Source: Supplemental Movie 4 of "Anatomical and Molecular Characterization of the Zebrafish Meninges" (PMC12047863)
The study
The authors describe the layers and cell types of the zebrafish meninges, the tissue around the brain, and test the role of ependymin (epd)-expressing cells of the leptomeninges, which they call Leptomeningeal Barrier Cells (LBCs).

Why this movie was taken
It is part of a chemical-genetic ablation test. Larvae carry epd:gal4-VP16, uas:ntr-mcherry and mrc1a:egfp. LBCs thus make mCherry (magenta) fused to nitroreductase, an enzyme that converts metronidazole (MTZ) into a toxic product. EGFP (green) marks veins, lymphatics and FGPs, which are perivascular scavenger cells of the leptomeninges. Lateral confocal views, starting at 5 days post fertilization: upper larva in 10 mM MTZ, lower larva in DMSO (control). The legend states one image every 10 min for 12 h; the file has 50 frames, fewer than that implies, so the exact time per frame is unsure. No clock or scale bar is visible in the frames supplied.

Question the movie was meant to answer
How do the magenta and green cells of the head look over time in the MTZ-treated larva compared with the DMSO control?

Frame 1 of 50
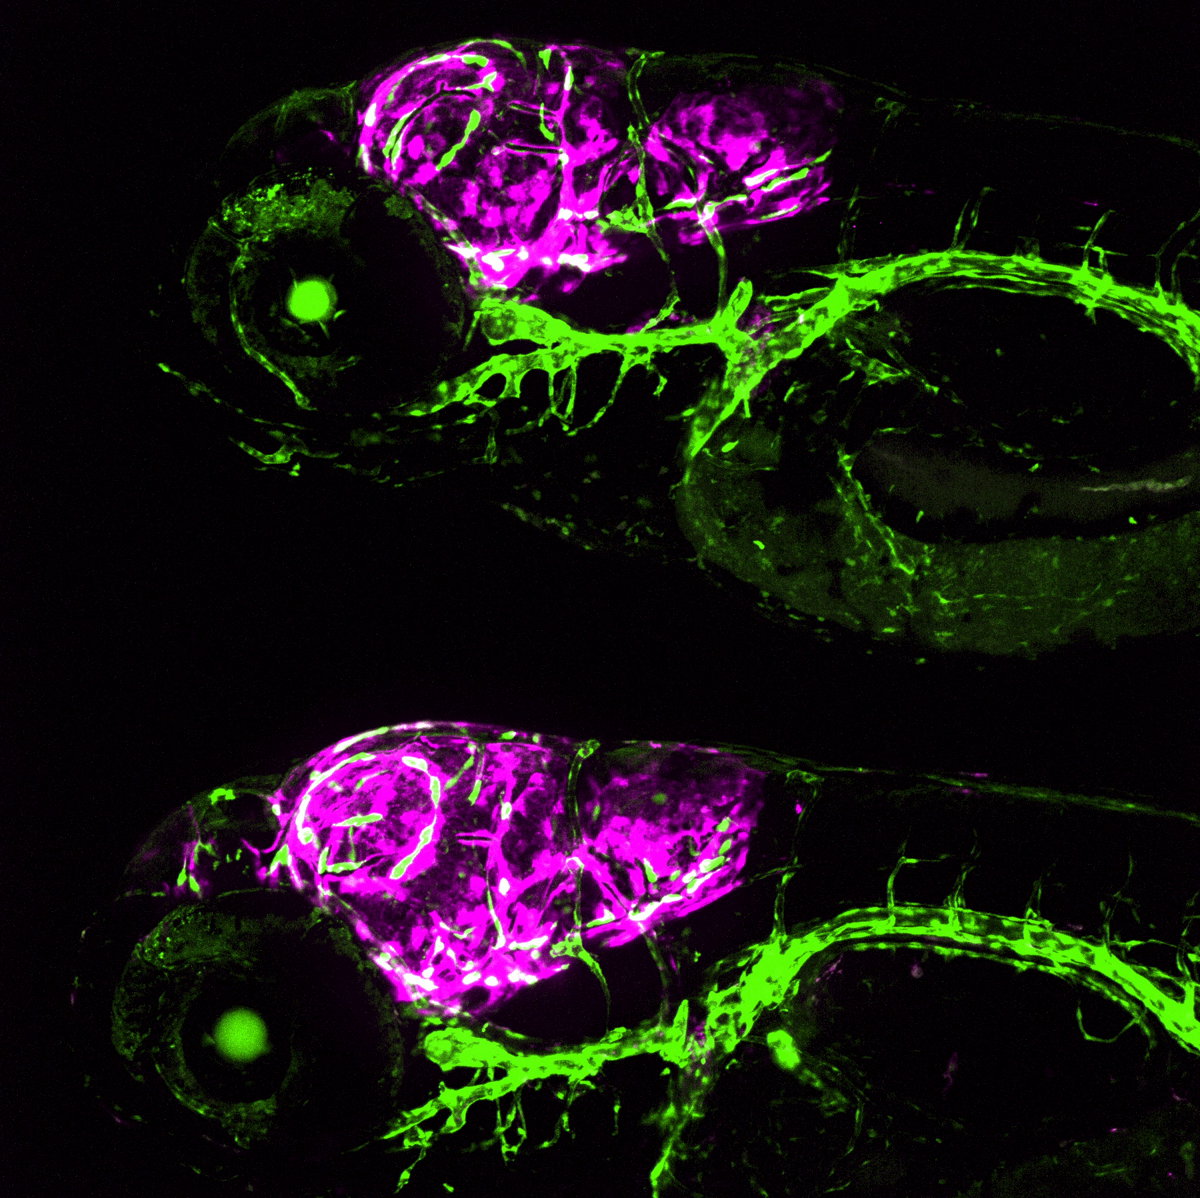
The leptomeninges of two 5-day-old larvae lie over the brain as a thin cellular layer, in which epd-expressing LBCs sit alongside veins and scavenging FGPs. The name the authors gave LBCs implies a barrier role, which the ablation is meant to test. Gal4-VP16 made in LBCs drives nitroreductase-mCherry, so these cells alone should activate MTZ into a DNA-damaging, toxic product. FGPs and endothelium carry only mrc1a:EGFP, so any change in them could be secondary to LBC loss, although escaping toxic product or general drug effects would need excluding.

At this point LBCs are abundant in both larvae. Their mCherry covers the midbrain and hindbrain and stops near the start of the spinal cord, with little over the forebrain. EGFP-positive profiles curve around the optic tectum and follow the hindbrain, probably a mix of FGPs and veins. They overlap mCherry in places, which in this view may be stacking rather than co-expression; other work finds epd-expressing cells wrapping FGPs (PMC11220022). Below the brain, the large head veins, probable facial lymphatics, cardinal vein and intersegmental vessels look continuous in both fish.

The larvae do not start equal: the MTZ larva's LBCs cover only about 60% of the control's area, in a patchier sheet with about half the total signal. Mosaic UAS expression, orientation or early drug action could explain this, so one frame cannot establish that ablation has begun, and each larva is best compared with its own start.

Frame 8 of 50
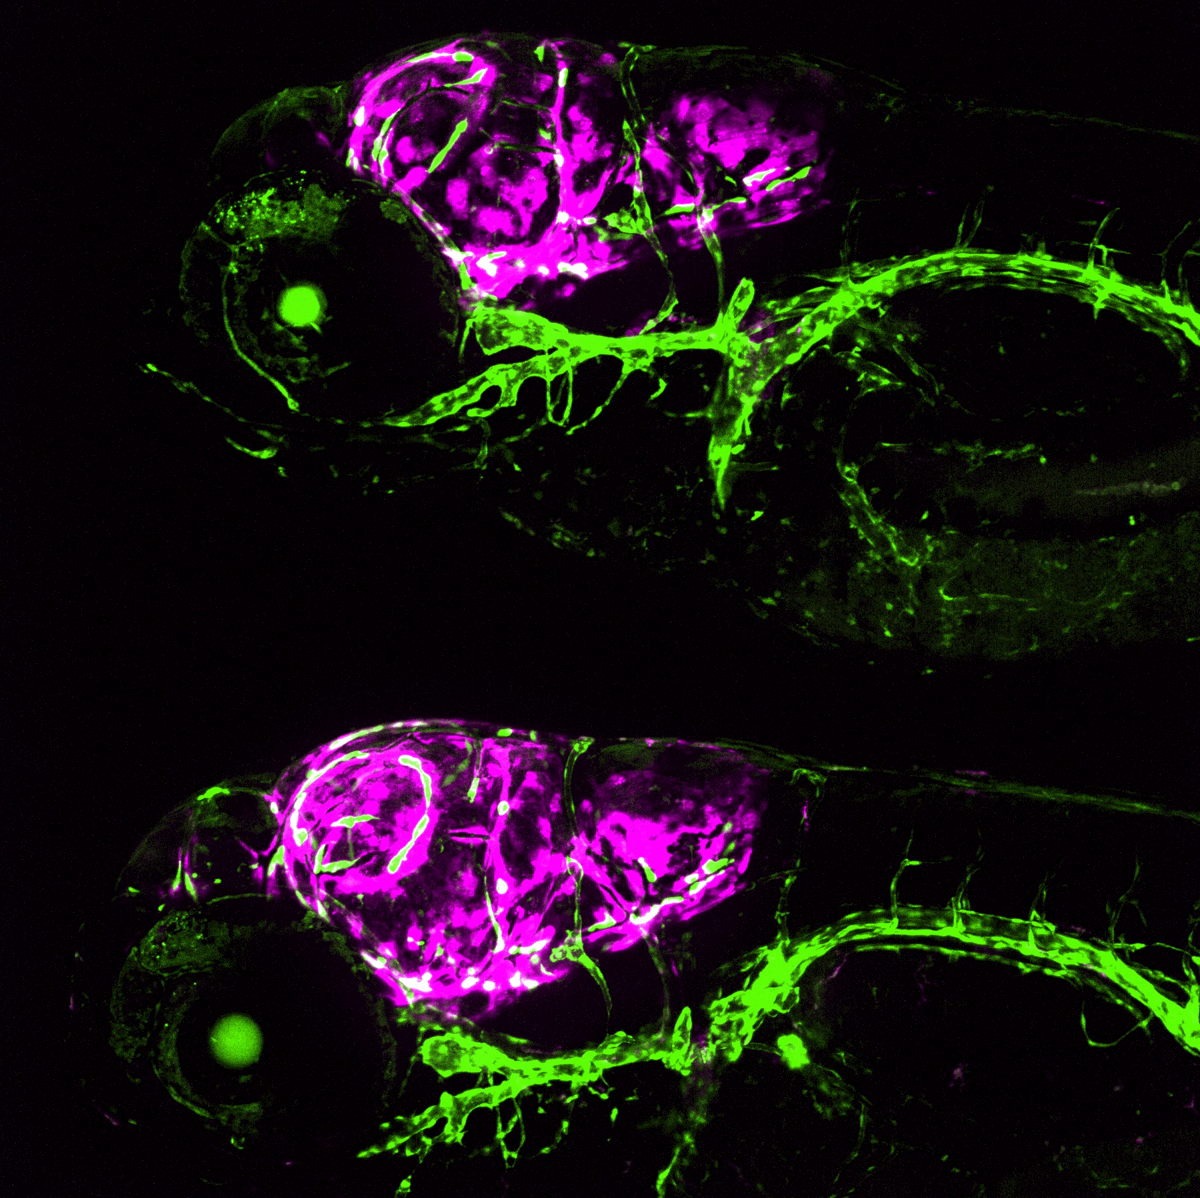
LBCs in the MTZ larva seem to be pulling together rather than disappearing. Over the midbrain and hindbrain, the fine, lacy mCherry texture gives way to smoother, thicker patches with wider gaps, clearest low on the midbrain, where a dark arc now surrounds a clump of cells. This builds gradually and fits early retraction or rounding as nitroreductase activates MTZ and damage accumulates. The mCherry stays bright, so most LBCs have probably not yet lysed. Control LBCs coarsen slightly in places but keep a more continuous cover, so focus or normal remodelling may explain part of the change, and death is not yet shown.

EGFP-positive profiles around the tectum and the large head veins persist in both larvae, so FGPs and endothelium show no obvious early loss. In the MTZ larva, the front of the yolk and the common cardinal vein beside it change outline abruptly between frames 3 and 5, while the head veins stay intact. That suggests a shift of the body or yolk, not vessel damage.

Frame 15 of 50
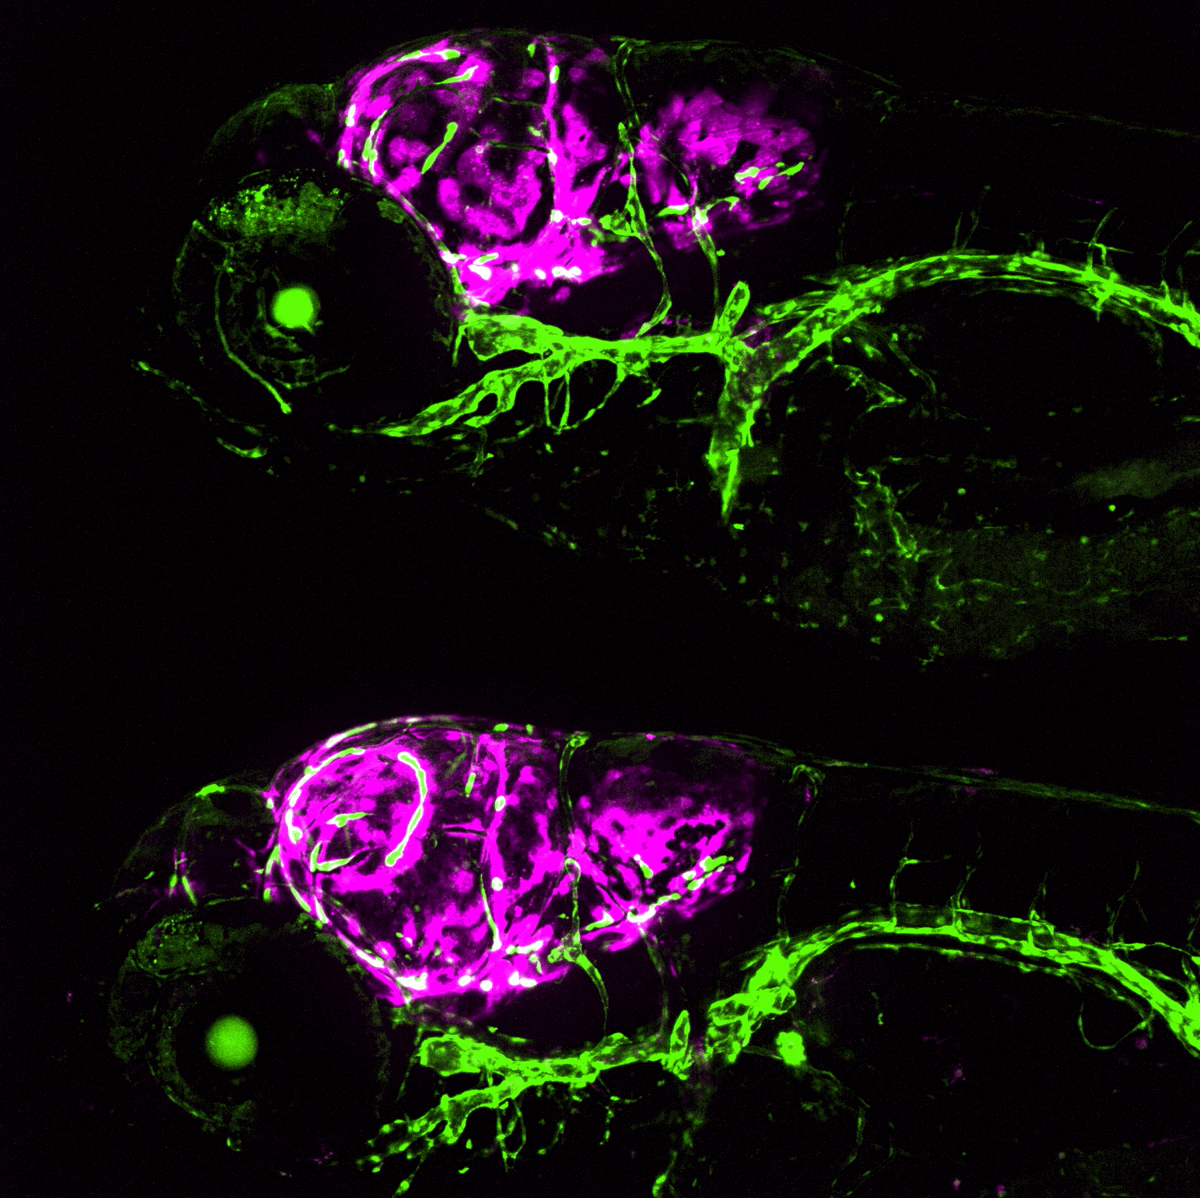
LBCs in the MTZ larva are changing form before they lose much mCherry. Their total signal holds steady and their covered area rises by about 6%, but the hindbrain sheet gives up about a third of its brightest signal as it spreads into smoother, blurred lobes, and the ringed midbrain clump goes from separate bright blocks to a fuller, grainy arc. Swelling, rounding or withdrawal of fine processes could each spread the same protein more evenly, although saturated display could hide small losses. The mean hindbrain signal falls no more than in the control, so leakage or death is not yet shown. LBCs along the lower midbrain edge stay bright; uneven nitroreductase levels or drug access might explain the regional difference. The control hindbrain sheet also opens sharper gaps, so gaps by themselves are not specific to MTZ. No individual LBC can be seen breaking up.

Probable FGPs over the MTZ hindbrain start to respond at the same time: their long, strap-like EGFP profiles thicken, become notched and begin to divide into lobes. FGPs therefore react while most LBC mCherry is still present. Profiles around the tectum keep their form, and the large head veins remain continuous.

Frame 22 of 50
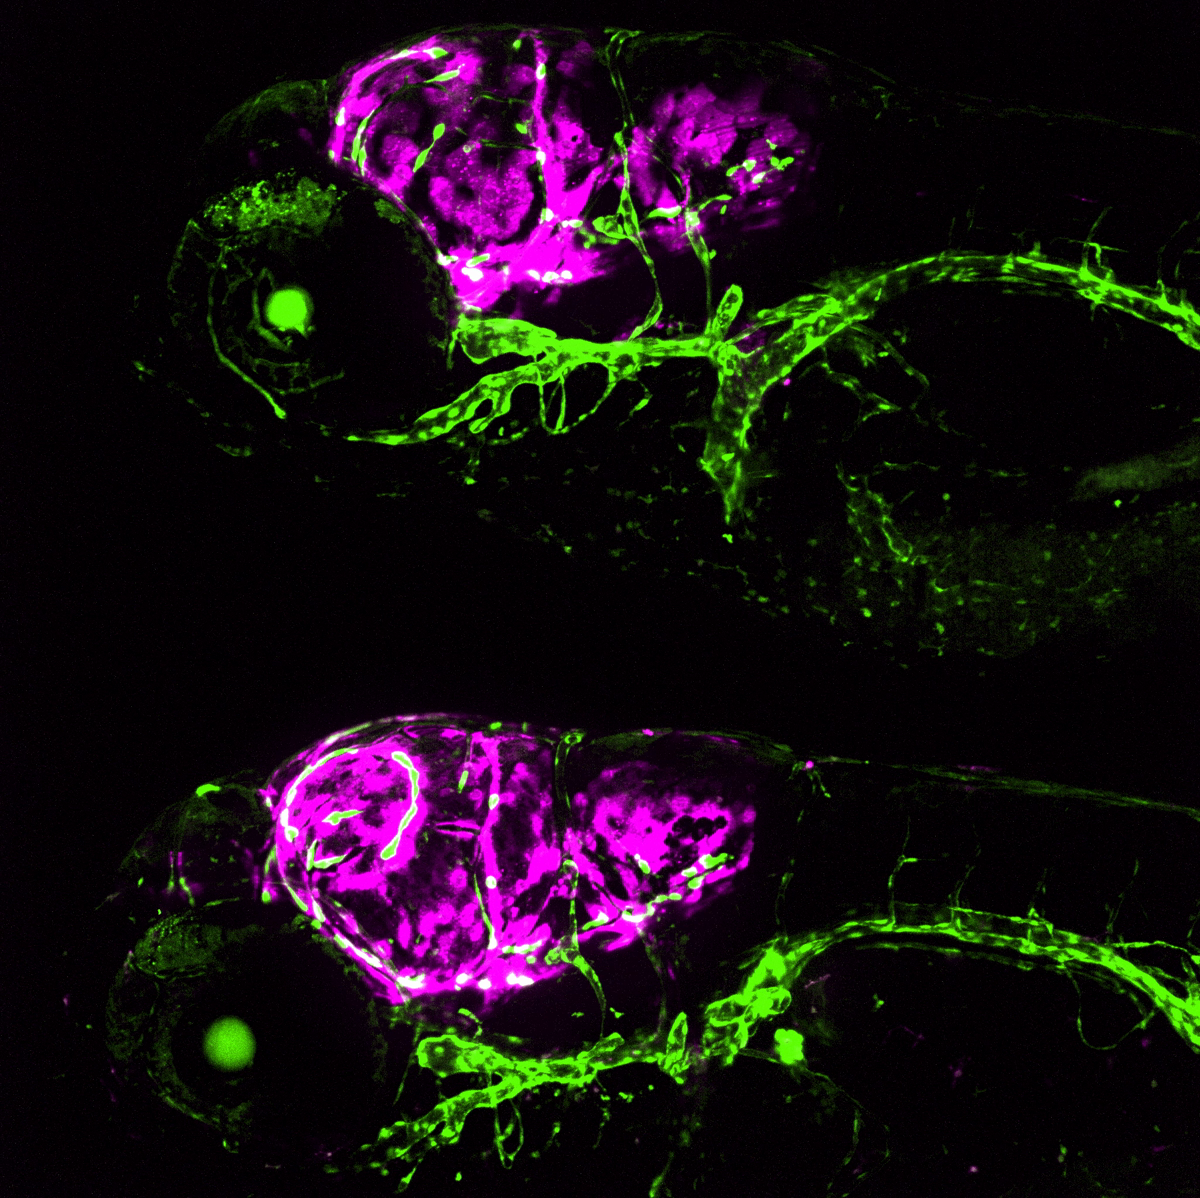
LBC damage in the MTZ larva advances only slowly here, while probable FGPs beside the LBCs clearly change shape. The ringed midbrain LBC patch loses its brightest blocks and becomes more evenly filled and finely speckled, with little change in total mCherry, and the hindbrain sheet remains blurred and streaky. Speckling could mean that LBCs are fragmenting or packing mCherry into vesicles, but no single cell can be followed through death. LBCs along the lower midbrain edge remain bright.

Probable FGPs over the MTZ hindbrain go from long straps to a cluster of rounder bodies; the longest profile falls to about half its starting length by frame 16, while control profiles keep theirs. A tectal profile also takes on a club shape. The control's tectal loop holds its form, though its hindbrain row becomes slightly beaded. In another epd-nitroreductase line treated from 5 days, FGPs (called muLECs) likewise collapsed from strips to ovals without apoptosis, and killing sox10-expressing cells did not cause this (PMC11220022). Lost LBC support is therefore the likeliest cause here, with a response to debris or tilt still possible. The large head veins remain continuous, arguing against general endothelial collapse. Control LBCs stay bright despite rounded hindbrain gaps.

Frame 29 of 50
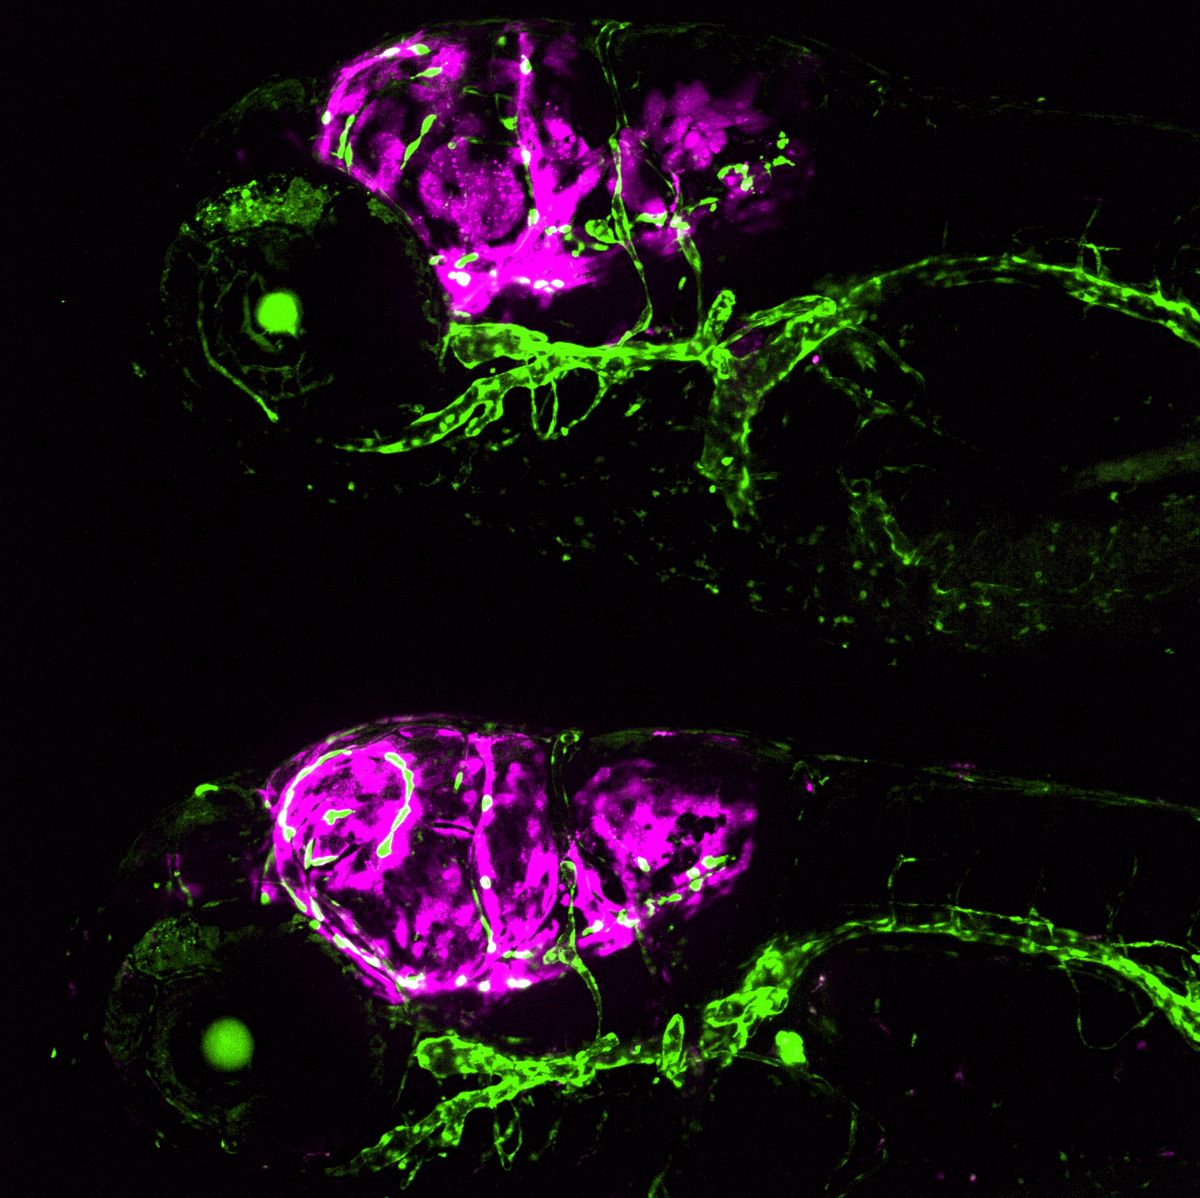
LBC loss in the MTZ larva is now clearest over the hindbrain. The mCherry sheet there shrinks into dim, lobed patches near the top, leaving little signal around the EGFP-positive cluster below. The ringed midbrain LBC patch separates further from its neighbours, becoming a grainy disc with a dark surround. This fits dying or detaching cells that leave mCherry in vesicles or debris, though living, rounded cells could look similar. LBCs along the lower midbrain edge stay bright, so ablation remains regional. Control LBCs also merge into smoother patches and bands but keep strong mCherry and broad cover, so loss of signal and cover separates the larvae better than texture does.

The probable FGPs in the MTZ hindbrain persist, and the club-shaped tectal cell and large head veins also survive, so LBC loss has not yet caused obvious loss of EGFP-positive cells. Two FGP lobes now join into an arch over a spotted mCherry patch, with the two signals overlapping along its edge. FGPs are scavengers, so this could be the start of engulfing a damaged LBC, but cells stacked in depth would look the same.

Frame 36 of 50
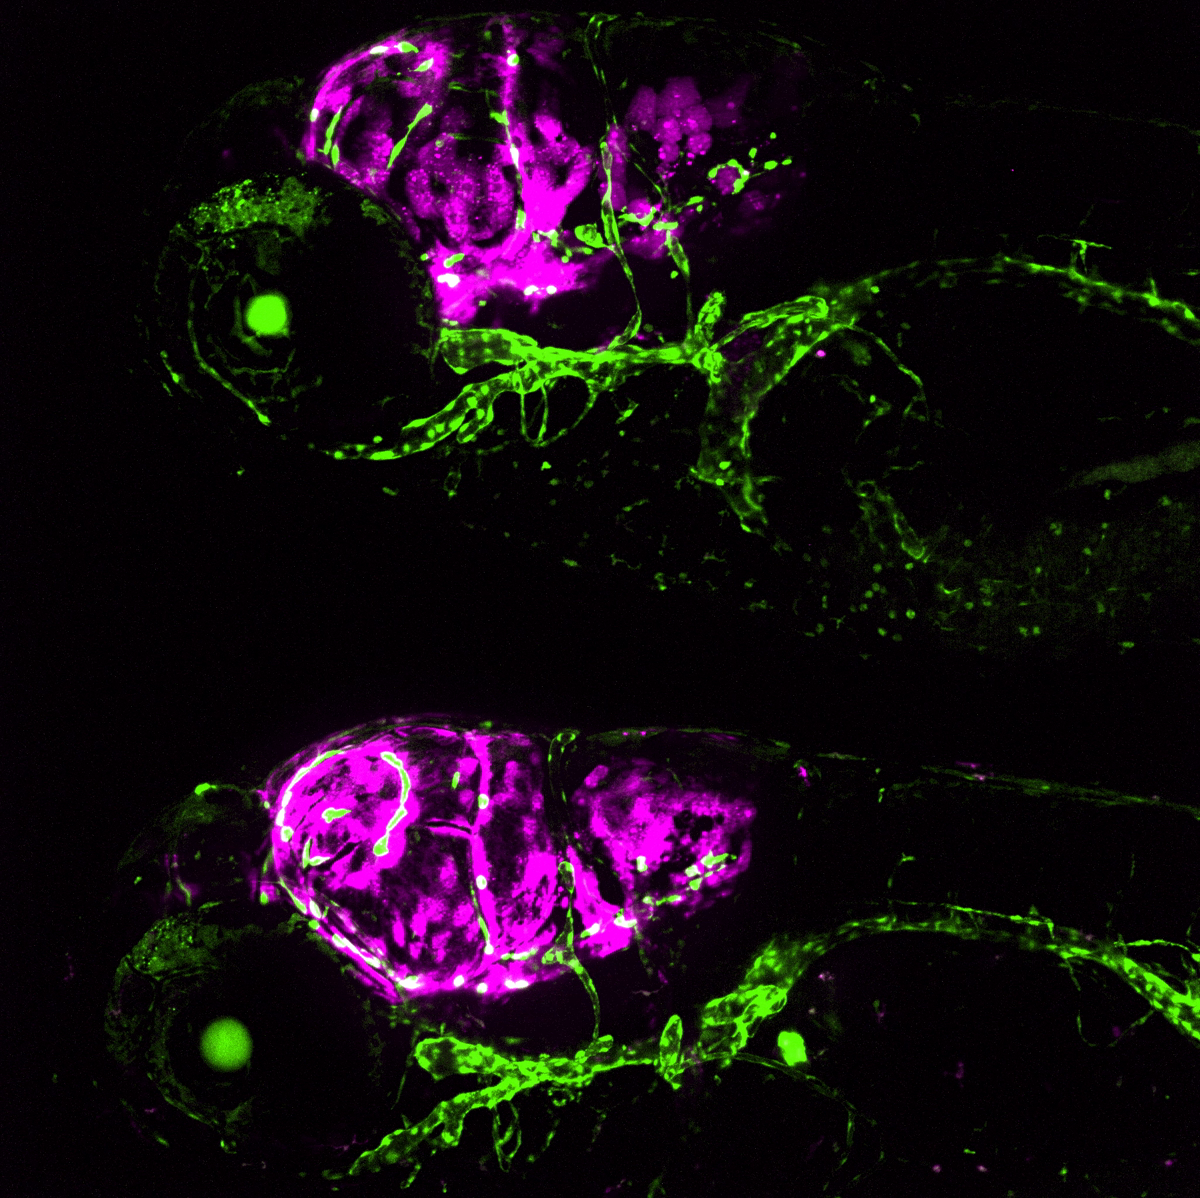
LBCs in the MTZ larva now seem to be breaking up, rather than only retracting and fading. The hindbrain remnant gradually resolves into a cluster of rounded, dim mCherry bodies with small bright specks around them, and the small gap in the grainy midbrain disc widens into a cleft that leaves uneven lobes. Rounding and fragmentation fit cell death after nitroreductase activates MTZ. The authors call it apoptosis, but no death marker is present, and other nitroreductase studies also implicate parthanatos, another death pathway set off by DNA damage (PMC13474575). LBCs along the lower midbrain edge still hold a broad, bright band, so damage remains regional. Control LBCs barely change, which argues against bleaching.

Probable FGPs over the MTZ hindbrain split further into small beads, some still joined by a thread, and the EGFP-positive arch closes into a horseshoe around one rounded mCherry body. The authors describe FGPs phagocytosing dead LBCs in MTZ-treated adults, so engulfment is a good reading here, but overlap in depth could look the same. The large head veins stay continuous.

